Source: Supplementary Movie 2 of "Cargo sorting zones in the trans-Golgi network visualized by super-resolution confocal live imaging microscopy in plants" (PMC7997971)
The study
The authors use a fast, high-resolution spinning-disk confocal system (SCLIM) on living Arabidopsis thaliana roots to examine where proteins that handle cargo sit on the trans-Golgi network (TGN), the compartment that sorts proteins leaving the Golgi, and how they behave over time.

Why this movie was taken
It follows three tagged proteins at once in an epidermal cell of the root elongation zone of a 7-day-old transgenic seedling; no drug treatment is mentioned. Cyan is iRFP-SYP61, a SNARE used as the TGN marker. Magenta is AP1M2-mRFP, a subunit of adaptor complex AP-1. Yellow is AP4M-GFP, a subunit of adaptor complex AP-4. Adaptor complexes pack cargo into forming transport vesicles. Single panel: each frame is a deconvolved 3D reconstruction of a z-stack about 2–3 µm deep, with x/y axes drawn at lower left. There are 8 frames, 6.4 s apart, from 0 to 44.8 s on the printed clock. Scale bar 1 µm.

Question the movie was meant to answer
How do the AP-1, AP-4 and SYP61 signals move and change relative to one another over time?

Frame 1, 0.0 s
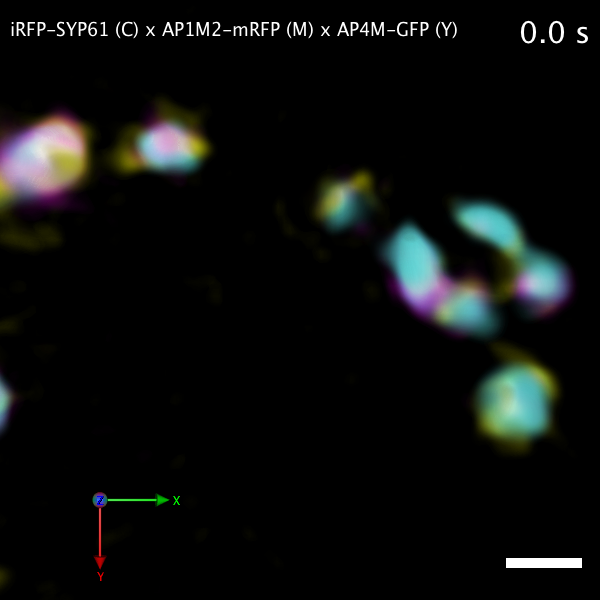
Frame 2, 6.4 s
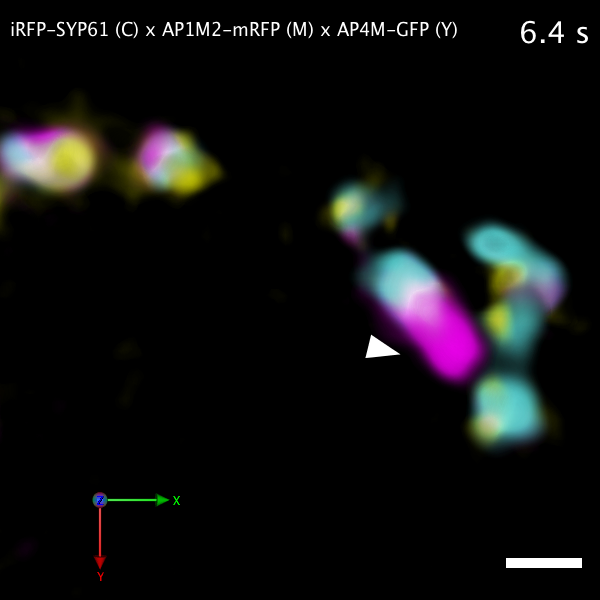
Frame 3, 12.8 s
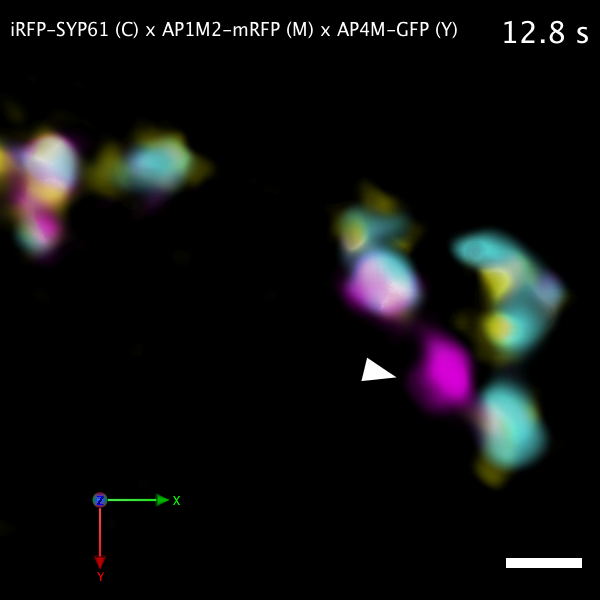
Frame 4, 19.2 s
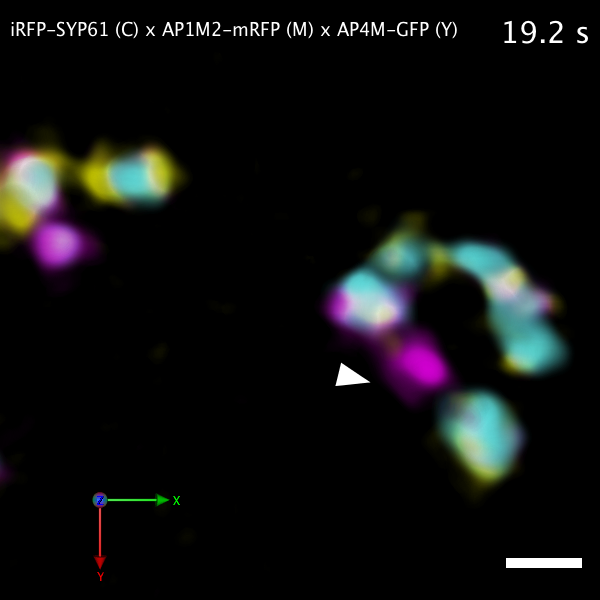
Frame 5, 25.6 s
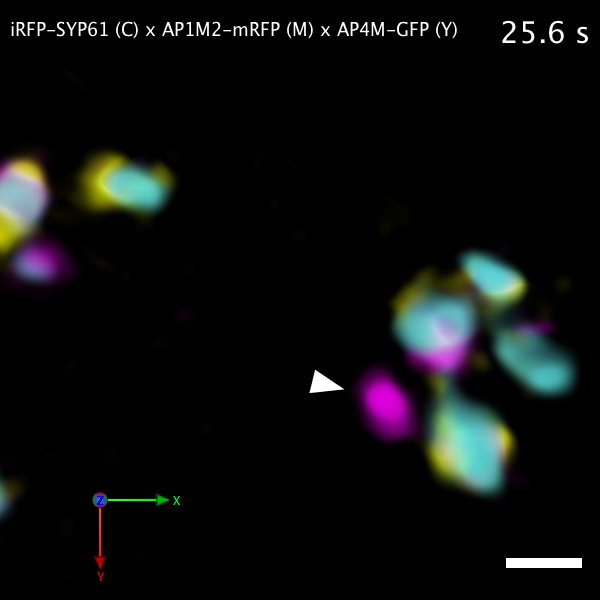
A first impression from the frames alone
AP-1 sits twice at a junction between an AP-4-poor and an AP-4-bearing SYP61 body, once just before the AP-1 structure appears. The frames show AP-1 at 0.0 s lying between the elongated SYP61 body and a smaller SYP61 body with AP-4. One interval later, a large AP-1 domain occupies that area. From 32.0 s the layout recurs, with AP-1 sandwiched between the parent and an AP-4-flanked TGN. The notes treat the first AP-1 signal as an edge and the second as a junction. I infer they may be one motif, with contact between two TGN bodies promoting AP-1 assembly or maturation of the AP-1 zone. The idea predicts release from the second junction, but the movie ends first. Two instances in a crowded projection could be chance.

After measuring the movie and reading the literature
AP-1 at junctions: layout real, contact trigger unproven
A sorting protein really does sit twice between two neighbouring sorting compartments in one plant root cell, but nothing available shows that touching causes it to assemble, and in another example from the paper its partner clathrin builds up on a compartment with no visible neighbour.

Plant trans-Golgi network bodies carry an AP-1 zone for secretion and an AP-4 zone for vacuolar traffic. The first reader saw AP-1 twice between an AP-4-poor and an AP-4-bearing SYP61 body and proposed that contact promotes AP-1 assembly.

The proposal cannot be tested properly here. No side view of this stack exists, and only one of the two contacts is seen to form.

The layout is real in projection, 2 of 2 junctions in one cluster. Contact AP-1 is 4.1 times the other rims at 0.0 s and 4.4-6.5 times at 32.0-44.8 s, and its peak matches the SYP61 gap. The AP-4 contrast holds at those times but not at 6.4-19.2 s. Cluster AP-1 doubles between the first two frames while the neighbouring group does not brighten, though movement in depth may contribute.

Order does not favour contact as the trigger of assembly. At 12.8-19.2 s, with the lower TGN separate, the parent already has AP-1 nearly as bright (116, 113) as at 25.6-44.8 s (123-152). But the evidence is mixed. Before contact that AP-1 points away from the neighbour; at 25.6 s it faces it, and by then the bodies are joined at low thresholds though separate at higher ones. Total parent AP-1 then rises from 216k to 411k. Contact might orient or hold AP-1 in this one case; rotation of the organelle would look the same.

Other contacts argue against a rule: 14 of 26 contact-frames have less AP-1 than free rim, though frames are not independent. With clathrin as a proxy, Movie 6 gives onset in 6/38 steps after contact and 21/188 without, p=0.42; Movie 5 gives presence in 9/35 and 5/33, p=0.37. These lean towards contact without significance, and 12 of 38 clathrin signals lie within 30 degrees of the neighbour against 6.3 expected. A modest effect is therefore not excluded.

Contact is not necessary, at least for clathrin: in Supplementary Fig. 4 it builds up and leaves a TGN with no visible touching neighbour. AP-1 buds from apparently isolated TGNs in Fig. 4b,d.

At junction 1 the authors enclose both bodies in one parent region, and an AP-4 part parting from a clathrin part is seen once in Movie 4. One TGN dividing is a good alternative.

The nearest paper opened is the source itself, which reports AP-1 budding and clathrin accumulation but, in what I read, not junctions. What is left as new is a position at two moments in one cluster. Its cause is untested.

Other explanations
1. Contact promotes or orients AP-1 assembly, about 10%. For: items AGAINST above. Against: Movie 6 onset 6/38 after contact, 21/188 after isolation, p=0.42, and p=0.34-0.42 at three other settings; presence 38/99 against 123/374, p=0.34; Movie 5 presence 9/35 against 5/33, p=0.37. Clathrin direction within 60 degrees of the neighbour 15/38 (12.7 expected), but 12/38 within 30 degrees (6.3 expected), which favours contact; non-independent frames. Low power.
2. Junction 1 is one TGN whose AP-4 part separates from its AP-1 part, about 35% for that junction; compatible with the main explanation. For: authors' ROI 1 encloses both bodies; in Movie 4 an AP-4 body and a clathrin body, joined at 0-3.1 s, are apart by 6.2 s (1 event); similar in Fig. 5a,c. Against: body identity between 0 and 6.4 s is inferred.
3. Overlap in projection at different depths, about 40% for at least one junction. Cannot be run: no angle views of Fig. 4; Fig. 2j side views show AP-1 and AP-4 can lie at different z on one TGN.
4. AP-1 at 6.4 s moved in z or was uncovered, about 25%. For: Fig. 4e has ROI-1 AP-1 near 0.9 at 0 s. Against: the AP-1-only panel is clearly brighter and larger at 6.4 s.

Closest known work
Nearest, opened: PMC7997971 (source). Same event; AP-1/AP-4 zones segregate and the AP-1 zone buds. Left as new: only the position of AP-1 between two bodies at two moments in one cluster.
PMC9402974 (opened by keyword): same zones; says TGN can dissociate from or associate with the Golgi; no contact-triggered AP-1 in the passages returned.
PMC6703704 (yeast TGN, opened by keyword): GGA then AP-1 assembly, TGN fragmentation; different organism, no contact trigger in the passages returned.
PMC6733968 and PMC3397496: openings of abstracts only; mammalian segregated AP-1 domains, and the kiss-and-run Golgi model.

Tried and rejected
Global gain change: rejected. Contact enrichment across the cluster: median below 1. Contact against clathrin presence, onset and direction: no significant effect on presence or onset in Movie 6 or presence in Movie 5; the detector does find clathrin (161 positive body-frames in Movie 6). The direction test in Movie 6 is mixed and was not rejected. My own earlier claim that the AP-1 cap stays on one side and clearly precedes junction 2 was weakened by a check. Movies 3 and 4 viewed, not scored. Side view of this stack: not available. The junction-1 contact already exists in the first frame, so its order cannot be tested.

